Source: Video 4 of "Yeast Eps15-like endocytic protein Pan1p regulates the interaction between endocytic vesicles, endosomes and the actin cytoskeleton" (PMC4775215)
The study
The authors ask what phosphorylation of Pan1p, an endocytic coat protein that can bind actin filaments, does in the endocytic pathway. They use live imaging of yeast carrying pan1-18TA, a version in which 18 threonines targeted by the Ark1/Prk1 kinases are changed to alanine so that they cannot be phosphorylated.

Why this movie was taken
It is part of the description of actin cables and endocytic vesicles in the mutant. A living pan1-18TA cell is shown in three panels: left, Abp140-3GFP, used to label actin cables (green in merge); centre, Pan1-18TA-mCherry, the mutant protein itself, used to label endocytic vesicles (red in merge); right, the merge, where overlap looks yellow. White arrowheads are drawn in the merge; the caption does not explain them. Widefield fluorescence, both colours taken simultaneously, apparently in a single focal plane. Frames are 1 s apart; the printed clock runs from 00:00 to 00:39. No scale bar is visible.

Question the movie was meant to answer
Where are the Pan1-18TA-mCherry structures relative to the Abp140-labelled actin, and how do they behave over time?

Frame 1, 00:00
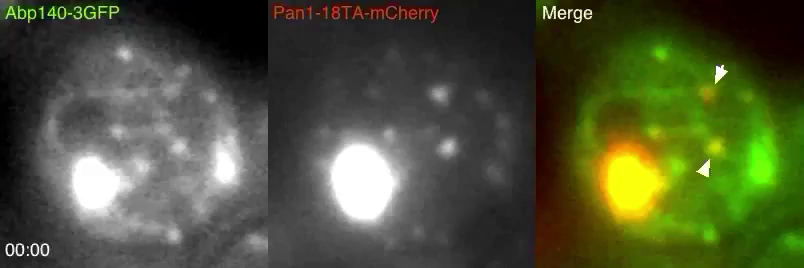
Budding yeast takes up membrane at cortical sites where coat proteins, including Pan1p, gather before a burst of branched actin drives the invagination inward. In wild-type cells, the kinases Ark1p and Prk1p then phosphorylate Pan1p, helping the coat come apart and be reused. Actin cables, which are formin-built bundles, run through the cytoplasm as transport tracks and can also guide endocytic vesicles. Pan1-18TA lacks 18 kinase target sites, so it may stay on internalised vesicles and keep its hold on actin. The movie tests whether such structures associate with cables and move along them.

At the start, this cell holds much of its mutant Pan1p in one huge mass that is also rich in Abp140. It is probably the clump of endocytic vesicles, endosomes and actin already known for this mutant [PMC8628263]; saturation hides its internal structure and true edge. Smaller Pan1-18TA puncta lie apart from it. Of the two arrowed, one overlaps a clear Abp140 spot, while the other carries much less Abp140. Faint Abp140 strands, probably cables, cross the cell. A bright Abp140 patch at the opposite cortex holds only faint Pan1-18TA, so the amount of actin does not simply follow the amount of mutant protein. One frame cannot separate internalised vesicles from cortical sites, nor show movement.

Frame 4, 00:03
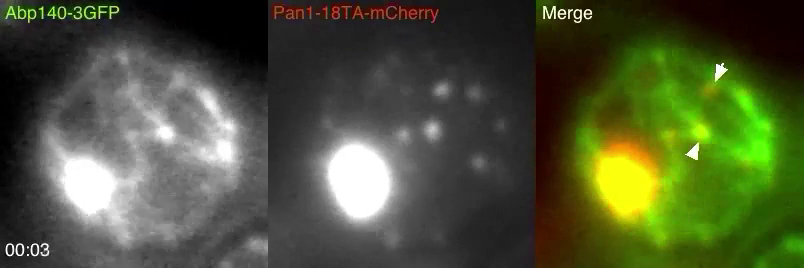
Several Pan1-18TA structures start to move independently. The lower arrowed punctum barely shifts in the first second, then over the next two travels roughly a tenth of the cell's width, away from the Abp140-rich cortex. The upper one hardly moves, so this is not simply drift of the whole cell. A third punctum near the big mass shifts the other way, narrowing the gap between them.

The moving punctum keeps its Abp140 association, though its Abp140 partner looks slightly offset at 00:02. By 00:03 it sits on a bright Abp140 spot joined to a strand running roughly along its line of travel. It may therefore be an internalised vesicle, still carrying mutant Pan1p, held on a cable; a cable swinging sideways or Brownian motion could also displace it over so short a path.

The cortex is active too. A Pan1-18TA punctum brightens at the edge of the opposite cortical Abp140 patch at 00:01 and lies slightly further inside by 00:03, while another, carrying Abp140, edges along the cortex toward the upper arrowed punctum. These could be endocytic sites or vesicles just leaving them. The patch itself gives way to elongated strands, either because actin is rearranging or because cables are moving into focus.

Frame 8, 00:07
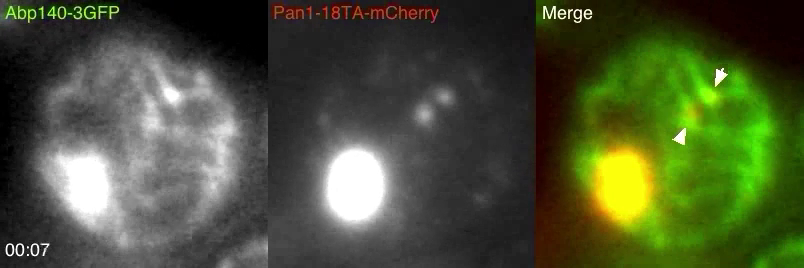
The Pan1-18TA structures string along shared actin and crowd together while that actin rearranges. At 00:04 one Abp140 strand links three of them: a newly visible punctum toward the cell interior, the lower arrowed punctum on a bright Abp140 spot, and the punctum beside the Abp140-rich cortex. Several vesicles held on one cable would look like this. From 00:05 to 00:07 the lower punctum moves about a tenth of the cell's width toward the upper one. Abp140 lines this path, fitting a vesicle carried along a cable, though the strand also changes shape and may have dragged it.

Two neighbours close on the lower punctum and are then no longer separate: the one from near the big mass by 00:05, and the newly visible one by 00:07. The lower punctum does not become brighter, so loss of focus may account for part of this as well as clustering.

The upper punctum becomes hard to follow. At 00:04 it forms one elongated signal with the punctum that had been approaching along the cortex; at 00:05 a bright spot lies beyond its old position, with a faint one near that position. The bright spot lies against a short Abp140 bar, then at a strand's end by 00:07, as if caught by a cable or assembling actin. It also moves back toward the lower punctum and the gap halves, but they remain separate.

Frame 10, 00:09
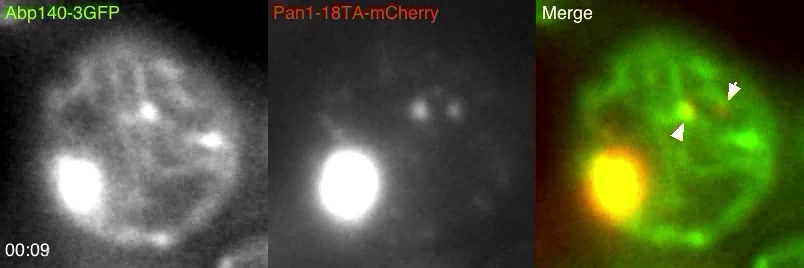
The two Pan1-18TA puncta exchange actin partners while cables reorganise around them. Between 00:07 and 00:08 the upper punctum moves about a twentieth of the cell's width toward the Abp140-rich cortex, along an Abp140 strand that now runs on toward that cortex. Such a short step fits carriage on a cable or displacement with a cable that is itself swinging. By 00:09 the punctum has shifted inward and is left with little Abp140, while the strand has faded. It has probably come off the cable, although the cable could simply have left the focal plane.

The lower punctum stays nearly still as the Abp140 beside it condenses into a bright spot at the end of a fine strand, suggesting capture by a cable or local actin assembly. The gap between the puncta has widened again, which weakens the idea that shared actin was pulling them together.

Near the opposite cortex, Abp140 gathers into a compact patch again with little mutant Pan1p.

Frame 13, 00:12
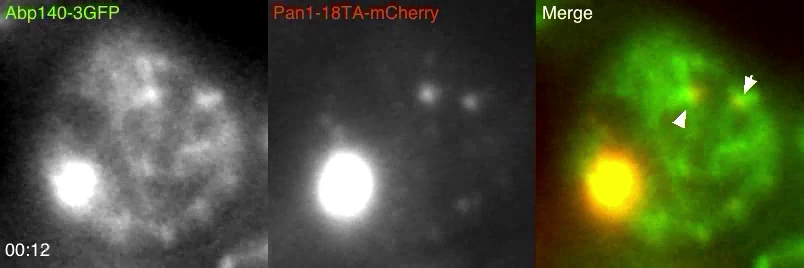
The Pan1-18TA puncta keep regaining actin and moving with it. The upper one, nearly bare at 00:09, has a faint Abp140 spot a second later, so any detachment was brief. It then jumps about an eighth of the cell's width toward the nearby cortex in one second, and by 00:12 has stepped partway back, against a bright Abp140 bar on its cortical side. Such reversal fits a punctum tethered to a swinging cable, or changing cables, better than steady one-way transport.

The lower punctum glides about a tenth of the cell's width along its strand, away from the big mass, by 00:11, then shifts toward the upper punctum. Abp140 travels with it but ends up to one side. The two puncta have opposite offsets, so channel misalignment cannot explain both; actin probably attaches asymmetrically.

The Pan1-poor Abp140 patch elongates, moves inward and fades into strands, consistent with a cable bundle rearranging or leaving focus.

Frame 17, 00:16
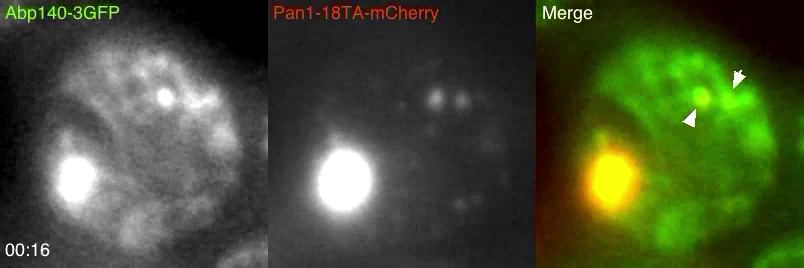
The inner (lower) Pan1-18TA punctum gains a tight hold on actin, while the outer (upper) one and its actin partner move partly independently. The inner punctum's Abp140 spot, clearly to one side at 00:12, closes on it within about two seconds, then stays compact and bright through 00:16, when no strand obviously joins it. The offset was therefore temporary. This may be a vesicle with its own actin, or a cable seen end-on.

The outer punctum overlaps an Abp140 spot at 00:13. By 00:15 that Abp140 lies at the end of a long strand along the cortex, having shifted nearly a tenth of the cell's width in one second; the punctum barely follows and trails at its edge. A loosely tethered vesicle or a cable sweeping past would both fit.

The puncta's separation shrinks by about two fifths, mostly by 00:15, but they remain distinct. By 00:16 the cortical strand is broken into blurred patches, through rearrangement or loss of focus.

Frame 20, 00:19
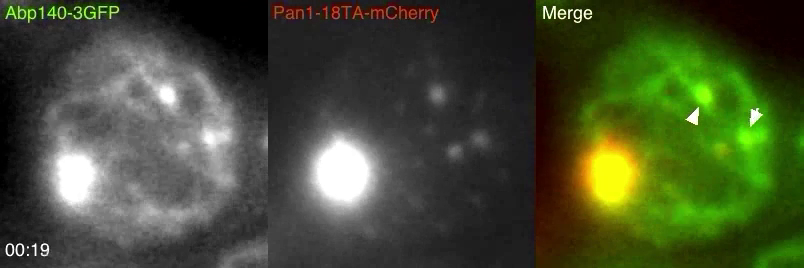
The outer Pan1-18TA punctum makes its longest sustained run so far and takes actin with it, while the inner one stays anchored. The outer punctum speeds up with each second, covering about a quarter of the cell's width along the nearby cortex without coming closer to it. At 00:18 one Abp140 strand links both puncta, and the outer's last, longest step roughly continues its line. By 00:19 it sits on a bright Abp140 bar joined to a cortical strand. If this cell is about 5 µm wide, it averaged near 0.4 µm/s, within the range reported for cable extension [PMC4480850]. Endocytic vesicles are also known to move passively with cables [PMC8628263], so it is probably riding a moving cable, though a sweeping cable could still drag it.

The gap between the puncta more than doubles, so any shared cable does not bind them rigidly. The inner's spot now has an attached strand, favouring cable attachment over isolated actin.

A third Pan1-18TA punctum appears near the cortex at 00:17 and by 00:18 lies about an eighth of the cell's width further inward, if it is the same one. It has little Abp140 until a faint spot at 00:19, so a vesicle entering focus and then gaining actin is possible, and its early shift has no visible cable.

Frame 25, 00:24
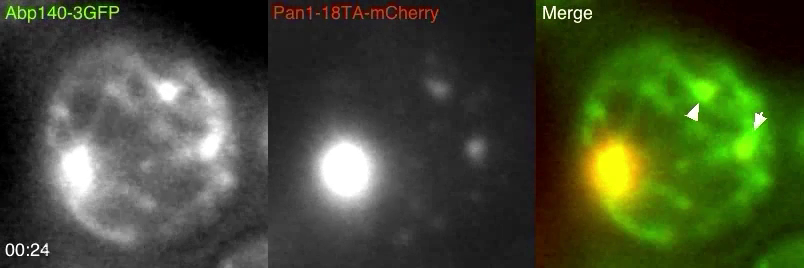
The Pan1-18TA punctum that appeared at 00:17 and the outer punctum are gathered together on shared actin, while the inner punctum stays anchored to a cable. The newcomer carries a weak Abp140 spot at 00:20, then in one second steps nearly a tenth of the cell's width toward the outer punctum. The two stay side by side through 00:22; then the outer one also shifts inward, and by 00:24 they form one spot about midway between their former positions. As they converge, the outer's Abp140 changes from a spot ending a long cortical strand into a bar pointing inward to meet them, so a swinging or bundling cable probably drew them together. The joined spot carries about four fifths of their earlier summed Pan1-18TA signal, more than either alone just before, so one has not simply left focus. They may have fused, clustered below the resolution limit or overlapped in depth. Repeated clustering of actin-holding vesicles could build the large mass, though nothing joins it here.

The inner punctum barely moves while a clear strand links its Abp140 spot to the cortex until 00:23, strengthening the case for cable tethering. This strand weakens by 00:24, yet the bright spot remains.

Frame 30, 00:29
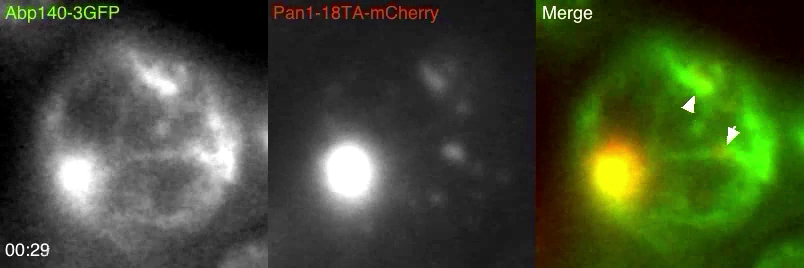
The merged outer Pan1-18TA punctum leaves the cortical actin and travels inward along a cable. It stays almost still through 00:27 while the Abp140 around it thickens into a large cortical patch. Over the same seconds a fine strand becomes clear, reaching almost to the big mass by 00:28. The punctum elongates and shifts slightly inward at 00:28, then moves about a tenth of the cell's width along this strand in the last second. The patch stays behind, and the strand hardly changes direction. A sideways-swinging cable would not produce this, so it is the best evidence yet for transport along a cable's axis, whether the vesicle slides on the cable or rides its lengthwise extension. The patch, left with only a trace of mutant Pan1p, does not need the punctum to persist. That trace is a faint spot on the side where the punctum had elongated, so a small part of the cluster may have come off and stayed behind.

The inner punctum stays anchored. Its Abp140 spot regains a strand to the cortex by 00:25 and is drawn into a bar by 00:29. Pan1-18TA also elongates along this bar, through stretching or two unresolved puncta.

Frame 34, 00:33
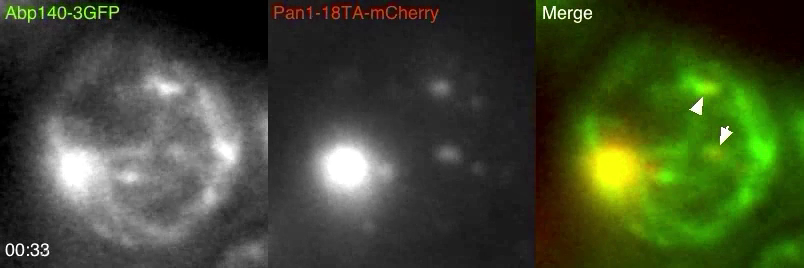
A smaller Pan1-18TA punctum carries actin to the big mass, giving the first direct support for the idea that the mass can grow by collecting such structures. It may start midway across the cell at 00:29 and jump about a sixth of the cell's width in a second, but faint signal already lay near its next position, so that first jump is uncertain. It pauses beside an Abp140 spot through 00:31, then closes in two further steps of about a tenth each and touches the mass by 00:33. Its Abp140, overlapping at first, ends up behind it, on the side away from the mass. Actin pushing from behind, or a cable being dragged along, would both fit. Contact alone does not show fusion, and until 00:32 the mass's bright outline is still shrinking as fluorescence fades or focus shifts, so growth itself is not seen.

The outer punctum pauses through 00:31, takes another inward step of about a fourteenth of the cell's width along its strand at 00:32, then slips about halfway back as the strand fades. Transport is therefore intermittent, perhaps lasting only while the cable holds.

The inner punctum compacts at one end of its dimming Abp140 bar, while a faint neighbour that had approached separates, so two unresolved puncta partly explain its earlier elongation.

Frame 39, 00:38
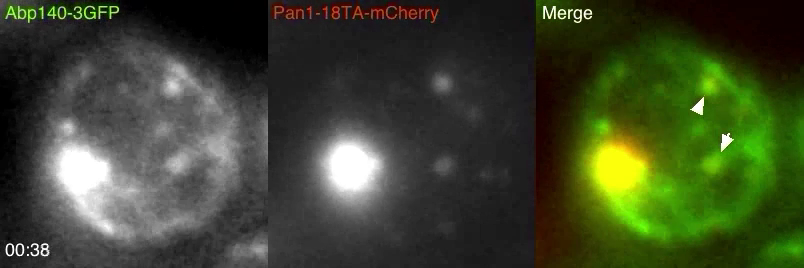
The big mass appears to take in the smaller Pan1-18TA punctum that reached it and becomes much richer in actin, strengthening the idea that it grows by collecting actin-bearing structures. By 00:34 that punctum is no longer separate, leaving only a small bulge through 00:37, and its trailing Abp140 spot has given way to a strand running from the mass toward the outer punctum. This strand shortens by 00:35, and an Abp140 protrusion remains on that side at 00:36. Between 00:33 and 00:36 the area of the mass's saturated Abp140 doubles, reversing a long decline, while its saturated Pan1-18TA area rises only by about a fifth. Cables may have been drawn in with the cargo, or new actin may have assembled there; a focus shift could contribute, and the mass's glare could hide a punctum that is merely docked.

The outer punctum does not resume its inward run. It drifts less than a tenth of the cell's width, mostly sideways, while regaining an Abp140 spot by 00:35 and a strand to the nearby cortex by 00:37. It has probably been recaptured by a cable that holds it rather than carries it inward.

The inner punctum stays anchored as its Abp140 bar condenses into a spot, later joined to cortical actin, then dims. Its faint neighbour, briefly Abp140-rich at 00:35, stays separate, so proximity alone does not ensure merging.

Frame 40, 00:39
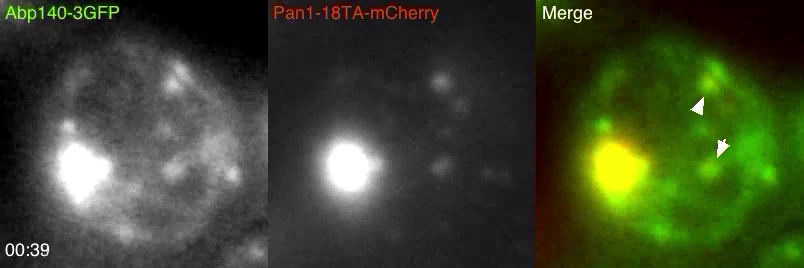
The two arrowed Pan1-18TA puncta stay with their actin to the end, while fainter ones shift around them. The faint neighbour of the inner punctum steps nearly a tenth of the cell's width toward it in one second. Little Abp140 accompanies it, so a cable below detection or diffusion could explain the shift, and the two remain separate. Another faint punctum becomes visible between the two arrowed ones, probably by entering focus. The inner punctum barely moves, and its Abp140 still extends toward the cortex, fitting a held rather than transported vesicle. The outer punctum and its Abp140 spot shift together only slightly.

A compact Abp140 spot brightens at the cortex beyond the outer punctum, near faint Pan1-18TA signal that was already there. Actin may be assembling at an endocytic site, or a cable may be coming into focus.

Over the whole movie, mutant Pan1p structures repeatedly hold, lose and regain actin, with short cable-aligned runs, pauses and reversals. One reaches the big mass, but fusion and the effect of lost phosphorylation cannot be judged without more resolution and a wild-type comparison.

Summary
In budding yeast, Pan1p joins the endocytic coat, and Ark1p/Prk1p phosphorylation normally helps it come off. Pan1-18TA cannot be phosphorylated at 18 of these sites. In this cell it occupies one large Abp140-rich mass, a clump already known for this mutant [PMC8628263], and several small puncta that repeatedly hold, lose and regain actin.

Early on, the two arrowed puncta make short moves, pauses and reversals while Abp140 strands rearrange (00:01–00:12); at 00:04 one strand links three puncta, and neighbours crowd onto both arrowed ones. One then stays largely anchored on an Abp140 spot, intermittently joined to a strand, from about 00:13. The other runs along the cortex on actin (00:16–00:19), and a newcomer joins it or overlaps it by 00:24. At 00:28–00:29 this merged punctum travels inward along a strand, leaving cortical actin behind, pauses, advances again at 00:32 and slips partway back. A smaller punctum reaches the big mass by 00:33 and is indistinguishable from it by 00:34, as the mass becomes richer in Abp140. Mutant coat structures therefore appear to be tethered to cables that sometimes carry them and sometimes only hold them.

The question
The movie answers this partly. Pan1-18TA structures often overlap Abp140 spots or sit beside them, frequently at the end of a strand or along one (00:04, 00:07, 00:19, 00:29), but they can also lose most of that signal (00:09). They move intermittently, and the best evidence for motion along a cable is the inward step at 00:28–00:29, because the strand hardly changes direction. Elsewhere, a swinging cable could drag the punctum. The one-second interval and single focal plane leave short paths, fusion and loss of focus ambiguous, and Abp140 also labels actin patches [PMC8628263], so its spots may be local actin rather than cables. Without wild-type cells, this movie cannot show that lost phosphorylation causes the behaviour; a companion movie shows large Abp140 clumps in pan1-18TA cells but not in the wild-type cells beside them, which supports that link for the mass only.

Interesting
First, the big mass may grow by collecting actin-bearing puncta: one arrives at 00:33 and is lost in the mass by 00:34, and the mass's saturated Abp140 area doubles by 00:36. Confidence is low to moderate, since this is one event, glare could hide docking, and focus may change the mass's apparent size. In a companion movie of another mutant cell the mass also contains the endosomal protein Hse1, so some arriving structures may be endosomes. Unsaturated 3D imaging, with photoconverted puncta followed into the mass, would test it.

Second, Abp140 accumulates at the cortex opposite the mass with only faint Pan1-18TA (00:00, and again as the punctum leaves at 00:29). This could be a cable-rich site or patch actin that has shed most of its coat. The accumulation is clear but its identity is not; formin and Arp2/3 markers, or formin inactivation, would distinguish these.

Third, the two arrowed puncta differ: one stays tethered while the other switches between movement along the cortex and inward movement. They may hold different numbers or orientations of filaments, or differ in age. The difference is clear here, its cause a guess. Deleting Pan1p's actin-binding domain reduces but does not abolish actin aggregates in this mutant [PMC8628263], so other linkers probably contribute. Tracking many puncta in 3D with a membrane dye, with and without that domain, would test this.

